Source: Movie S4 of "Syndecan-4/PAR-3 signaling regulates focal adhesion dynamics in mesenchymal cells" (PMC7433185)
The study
The authors use a rat astrocyte cell line (DI TNC1) and mouse fibroblasts to ask how the neuronal surface protein Thy-1, acting through integrin and Syndecan-4, affects cell adhesion and migration, and whether the adaptor protein PAR-3 has a part in this.

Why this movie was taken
It is one of four movies comparing control and PAR-3 siRNA, each with Thy-1-Fc or the control fusion protein TRAIL-R2-Fc. Here DI TNC1 cells received PAR-3 siRNA, to lower PAR-3, and mCherry-vinculin (red), which marks focal adhesions, the contacts between cell and substrate. Cells were kept 4 h in 10 µM nocodazole, which depolymerises microtubules; it was then removed (time zero) so that microtubules could regrow, and TRAIL-R2-Fc was added. Single panel, epifluorescence, recorded for 30 min. Methods say one image per min, but the file has 61 frames, so the frame interval is unsure. No printed clock or scale bar.

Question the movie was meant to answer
What happens, if anything, to the vinculin-marked focal adhesions over time after nocodazole removal in this condition?

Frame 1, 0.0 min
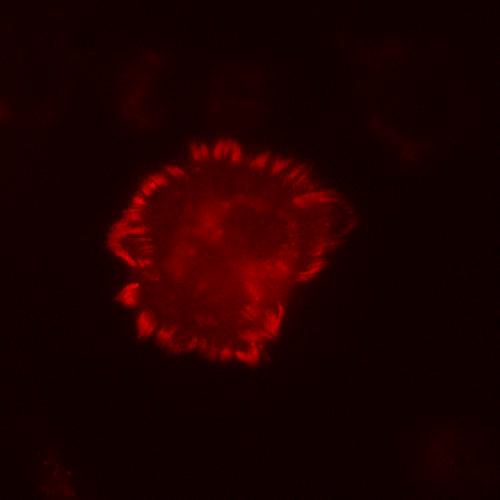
The astrocyte grips its substrate through focal adhesions, where clustered integrins connect the matrix to actin bundles through talin and vinculin. Vinculin is recruited as tension exposes its binding sites on talin, so mCherry-vinculin reports mainly mature, load-bearing contacts, plus a soluble cytoplasmic pool.

In other cells, losing microtubules releases GEF-H1, which activates RhoA and myosin II, and it also stops the microtubule-guided delivery and endocytosis that dismantle adhesions. Contacts therefore enlarge and persist. When nocodazole is washed out, regrowing microtubules reach them and typically trigger a wave of disassembly within tens of minutes, followed by reassembly. The experiment asks whether that turnover occurs in a cell with lowered PAR-3, a polarity adaptor, and without the Thy-1 signal, since TRAIL-R2-Fc is the control protein.

At time zero this cell looks as expected after nocodazole: thick, mostly radial vinculin plaques crowd nearly the whole margin, with few distinct ones beneath the centre. No single front dominates, which suggests contraction pulling inward all round. The diffuse central haze is probably soluble vinculin in the thicker cell body, with the dimmer oval likely the nucleus. Neither microtubules nor PAR-3 is labelled, so their state is inferred from the treatment.

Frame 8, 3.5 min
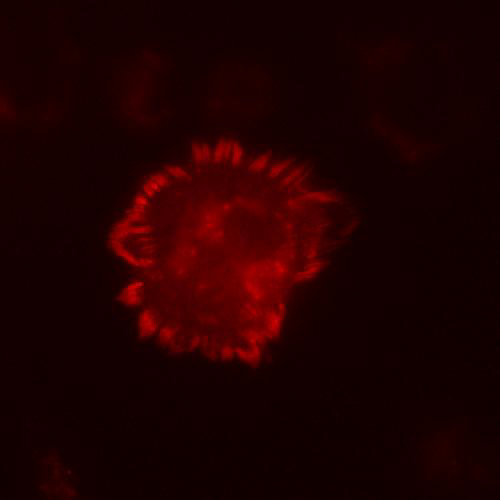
The cell keeps its whole adhesion belt through these first minutes, so no general disassembly has started, but its contacts are already growing inward. All round the margin the inner ends of the plaques advance toward the cell centre while most outer tips hold, and clear radial plaques lengthen by about a tenth. Opposite sides move toward each other while nearby cells stay put, so stage drift cannot explain it. Adhesion material is probably being added along the actin bundles that pull on each contact. In U2OS cells, adhesions elongate along such bundles as actin flows inward (PMC3726642). The upper of the two large plaques on the lower flank also shifts its outer edge slightly inward, which may be early sliding.

The lobe beside the nucleus changes most. The bright cell body there draws back toward the nucleus, so the lobe's interior loses about a quarter of its signal, and its thick upper plaque shortens from the inner end. The curved rim at the tip dims but remains an arc. Microtubules are unseen, so whether they have reached these contacts is unknown.

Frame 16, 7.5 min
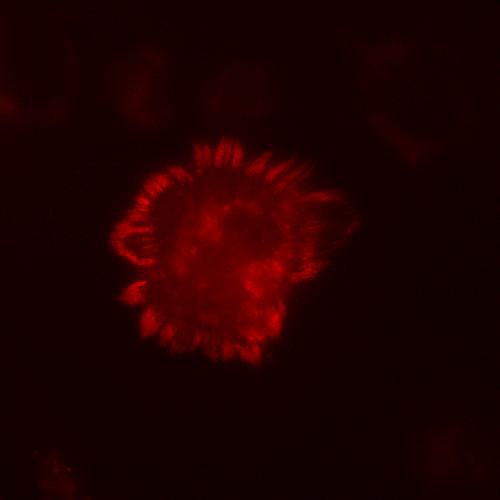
The cell still holds its adhesion belt at 7.5 min, and the disassembly wave often seen after washout in other cells has not visibly begun. Instead, plaques around most of the margin keep extending toward the cell centre, by nearly a fifth in length over this interval, while most outer tips stay in place. This fits anchored integrin-talin scaffolds that add material at the end attached to the stress fibre. The upper large lower-flank plaque again shifts inward at both ends, and the belt on opposite sides moves centripetally while nearby cells hardly move, so this is the cell's own remodelling rather than stage drift.

The lobe beside the nucleus keeps changing. Its upper plaque loses more vinculin from the inner end, leaving a shorter streak outward, while its lower contact spreads into less sharply defined strands and moves toward the nucleus together with the retreating edge of the bright cell body. Small contacts along the lower margin also lose about a fifth of their signal while the cell body hardly dims, so some local release is under way. Lowered PAR-3, the lack of Thy-1 and the state of the microtubules cannot be separated here.

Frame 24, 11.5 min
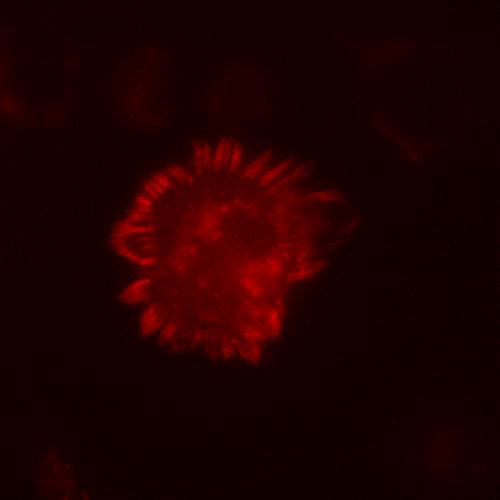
The cell still has its adhesion belt at 11.5 min, and plaques around most of the margin continue to lengthen toward the cell centre, by about a tenth since 7.5 min, while their outer tips hold. The two large plaques on the lower flank opposite the lobe now also extend from nearly fixed tips, so their early inward shift has not become continued sliding. The plaques become longer rather than brighter, and most peak signals fall slightly, which suggests that vinculin is spread along a growing scaffold. Inward growth fits adhesion material being added along actin bundles. It needs enough myosin activity to keep actin flowing inward, but in U2OS cells it continues even when tension is greatly reduced (PMC3726642), so it does not show that contractility is still high.

The looped group keeps its shape, though its outer arc dims. In the lobe, the edge of the bright cell body retreats further toward the nucleus, and the lower contact continues to break into thin strands while sliding the same way. Small contacts on the lower margin keep losing vinculin. The movie cannot show whether microtubules have regrown or whether lowered PAR-3 is responsible.

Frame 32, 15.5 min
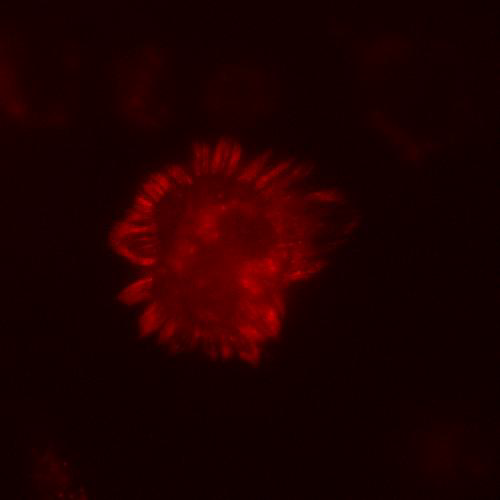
The cell keeps its adhesion belt through the middle of the recording, and no disassembly wave is visible. Nearly every large plaque on the margin can still be matched, so integrin-talin scaffolds probably remain assembled.

Inward growth continues around much of the belt, adding roughly another seventh to plaque length. The upper of the two large lower-flank plaques becomes longer and narrower, with its outer tip edging slightly outward, and the plaques along the upper margin and above the lobe extend further toward the cell centre. Most plaques dim by about a tenth while the diffuse vinculin of the cell body falls only about 2%. Photobleaching alone therefore cannot explain the dimming; vinculin is probably thinning out along the lengthening contacts, with some loss. The small contacts of the lower margin have faded to about half their starting signal, which is real local release.

In the lobe, the upper plaque has stopped shortening and the cell-body edge retreats more slowly, while the lower contact, in fine, broken strands, still moves toward the nucleus. Whether unseen microtubules have reached these contacts, or lowered PAR-3 matters, remains open.

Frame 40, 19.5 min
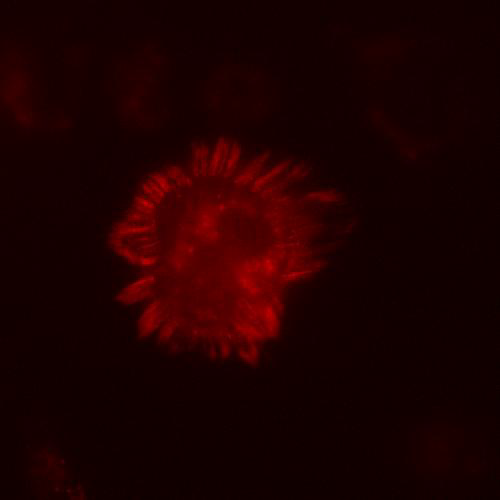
The cell keeps its adhesion belt to nearly 20 min, and remodelling still does not amount to a disassembly wave. Instead the large plaques keep extending inward, by about 15% over this interval, and are now nearly twice their starting length while their outer tips hold. They also dim faster than the diffuse vinculin of the cell body, so photobleaching explains only part of the fall; vinculin is probably spreading along a longer contact, with some release. The looped group keeps its shape.

The lobe is reorganising too. Its lower contact gradually changes from beaded fragments into thin, straighter streaks pointing outward and moves closer to the nucleus, probably as vinculin-bearing adhesions align along actin bundles under pull. The upper plaque lengthens slightly inward, while the faint contacts at the lobe's tip continue to fade. Local loss and reinforcement therefore occur side by side.

Inward actin flow along bundles would explain both the growing belt and this alignment. Microtubule regrowth remains unseen, and a role for lowered PAR-3 needs the control siRNA movies.

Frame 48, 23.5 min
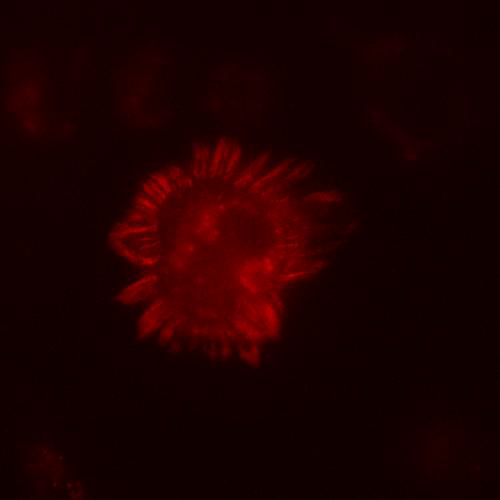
The cell still holds its adhesion belt at 23.5 min, and it remodels less over this interval than in the last. The radial plaques and large lower-flank pair keep their outer tips and still lengthen inward, but by only about 8%, so their integrin-talin scaffolds probably remain anchored while growth slows. No disassembly wave has appeared.

The other changes are small. The looped group's strands separate slightly more clearly, probably through vinculin refining along actin bundles, or just better focus. In the lobe, the edge of the bright cell body has almost stopped retreating, the lower streak persists, and the faint tip contact remains visible, so the fading I noted there has at least paused.

A dim neighbouring cell gradually shifts by several times more than this cell's plaques do. Stage drift therefore cannot explain its movement, which may be retraction or reshaping. Whether lowered PAR-3 contributes to this cell's stability remains open.

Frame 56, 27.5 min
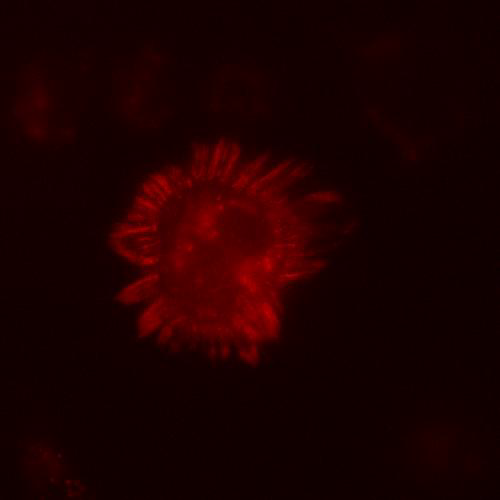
The cell still grips through the same belt of adhesions at 27.5 min, close to the end of the recording, and no disassembly wave has appeared. The radial plaques and the large lower-flank pair keep their outer tips and lengthen inward by about another tenth, so they are now a little more than twice as long as at the start. Their integrin-talin scaffolds probably remain anchored to actin bundles. Most plaques again dim by several percent, more than the diffuse vinculin of the cell body, which fits vinculin spreading or partly leaving as well as photobleaching.

The lobe changes little. Its tip contact weakens slightly, while its upper plaque and lower streaks persist. The plaques just above the lobe hold their signal.

The dim neighbour keeps shifting toward this cell while this cell's outer tips stay put, so the neighbour is probably still reshaping. Persistence of this cell's belt could reflect impaired turnover, but the movie cannot separate lowered PAR-3, absent Thy-1 or slow microtubule regrowth.

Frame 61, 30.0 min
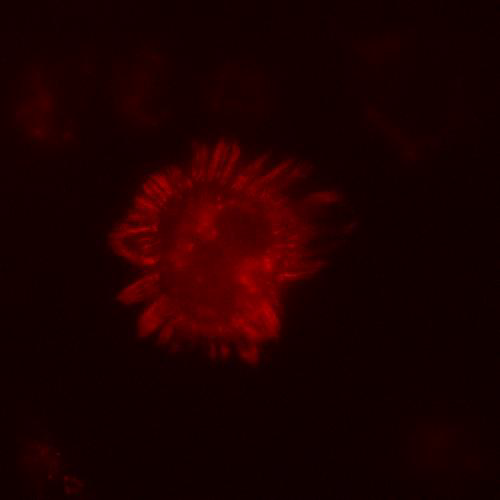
The cell ends the half hour on the same belt of adhesions it started with, and over these last minutes its measured plaques stop lengthening. The radial plaques, looped group and large lower-flank pair keep their positions and length, so their integrin-talin scaffolds probably remain anchored to actin bundles. In the lobe, the upper plaque and lower streaks persist. The tip contact is still faintly present, so the weakening I noted at 27.5 min has not led to its complete loss.

Across the movie, large plaques on the upper margin and the flank opposite the lobe grew inward to a little more than twice their length, from nearly fixed outer tips, while vinculin became less dense along them. The cell released small contacts on the lower margin and drew its body back from the lobe, but showed no belt-wide disassembly and reassembly. Poor microtubule-triggered turnover, slow microtubule regrowth or a wave after 30 min could each explain this. With one cell and no microtubule label, the movie cannot say whether lowered PAR-3 or the lack of Thy-1 matters.

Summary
The astrocyte holds its substrate through integrin clusters linked by talin and vinculin to contractile actin. In other cells, nocodazole enlarges these contacts through RhoA and myosin II (PMC4272306), and regrowing microtubules then promote their disassembly; in mouse fibroblasts this is visible 15 min after washout (PMC2270904).

At 0 min, short, thick vinculin plaques crowd the margin. From the first minutes to about 27.5 min, plaques along the upper margin and the flank opposite the lobe extend steadily toward the cell centre from nearly fixed outer tips, then stop. Five measured plaques reach a little more than twice their starting length, turning a compact belt into long radial contacts. Meanwhile the cell body draws back from the lobe beside the nucleus, mostly in the first 12 min, shortening the lobe's upper plaque and emptying its interior, and small contacts on the lower margin fade to about half by 15.5 min.

Plaque peaks dim by about 20–50%, but the diffuse vinculin of the cell body by only about 12%. Photobleaching is therefore part of it, and vinculin also becomes less dense along the lengthening contacts. Microtubules, actin and PAR-3 were not visible.

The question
Most vinculin-marked adhesions persist for 30 min after washout, and many elongate inward; the cell shows no general wave of disassembly and reassembly. Frames at 0, 7.5, 15.5, 23.5 and 27.5 min show this best, with matching outer tips and progressively longer plaques. Clear loss is local: the lobe's interior and upper plaque by 7.5 min, and small lower-margin contacts from about 7.5 min onward.

The companion movies narrow the interpretation, with one main cell each. The control siRNA cell given the same TRAIL-R2-Fc also keeps nearly all its adhesions, with less rearrangement, so persistence here need not come from lowered PAR-3. The control siRNA cell given Thy-1-Fc loses most of its peripheral contacts and retracts strongly within about 15 min. The PAR-3 siRNA cell given Thy-1-Fc keeps its main contacts past 20 min and changes later. This pattern fits a need for the Thy-1 signal, and a review describes PAR-3 acting in adhesion disassembly through Syndecan-4 after Thy-1 binding (PMC10720913). Single cells cannot establish it, and slow microtubule regrowth remains possible.

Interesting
1. The plaques grow at their inner ends while their outer tips hold (0 to 27.5 min). The elongation is clear; its cause is not. Continued actin flow along bundles after washout is likely, and it need not mean high tension, since in U2OS cells adhesions elongate at the same rate when tension falls by 75% (PMC3726642). Test with TIRF imaging of vinculin and actin, traction force microscopy and graded ROCK inhibition.

2. The cell body retreats from the lobe while fine vinculin streaks become distinct at its base near the nucleus (15.5–30 min). The cell may be shifting its grip inward there, perhaps before retraction. Confidence is moderate, since fading haze could reveal existing streaks. Test with paxillin, membrane and microtubule markers over longer recordings.

3. The dim oval, probably the nucleus, shifts away from the lobe and narrows: its lobe-side edge moves inward, mostly in the first 20 min, and the opposite edge moves less than half as far. The edge follows the retreating cell body, so the nucleus may be pushed or squeezed by it, or repositioned by unseen microtubules. Confidence is moderate for the movement and low for the cause. Test with nuclear and tubulin labels, with and without dynein or myosin inhibition.

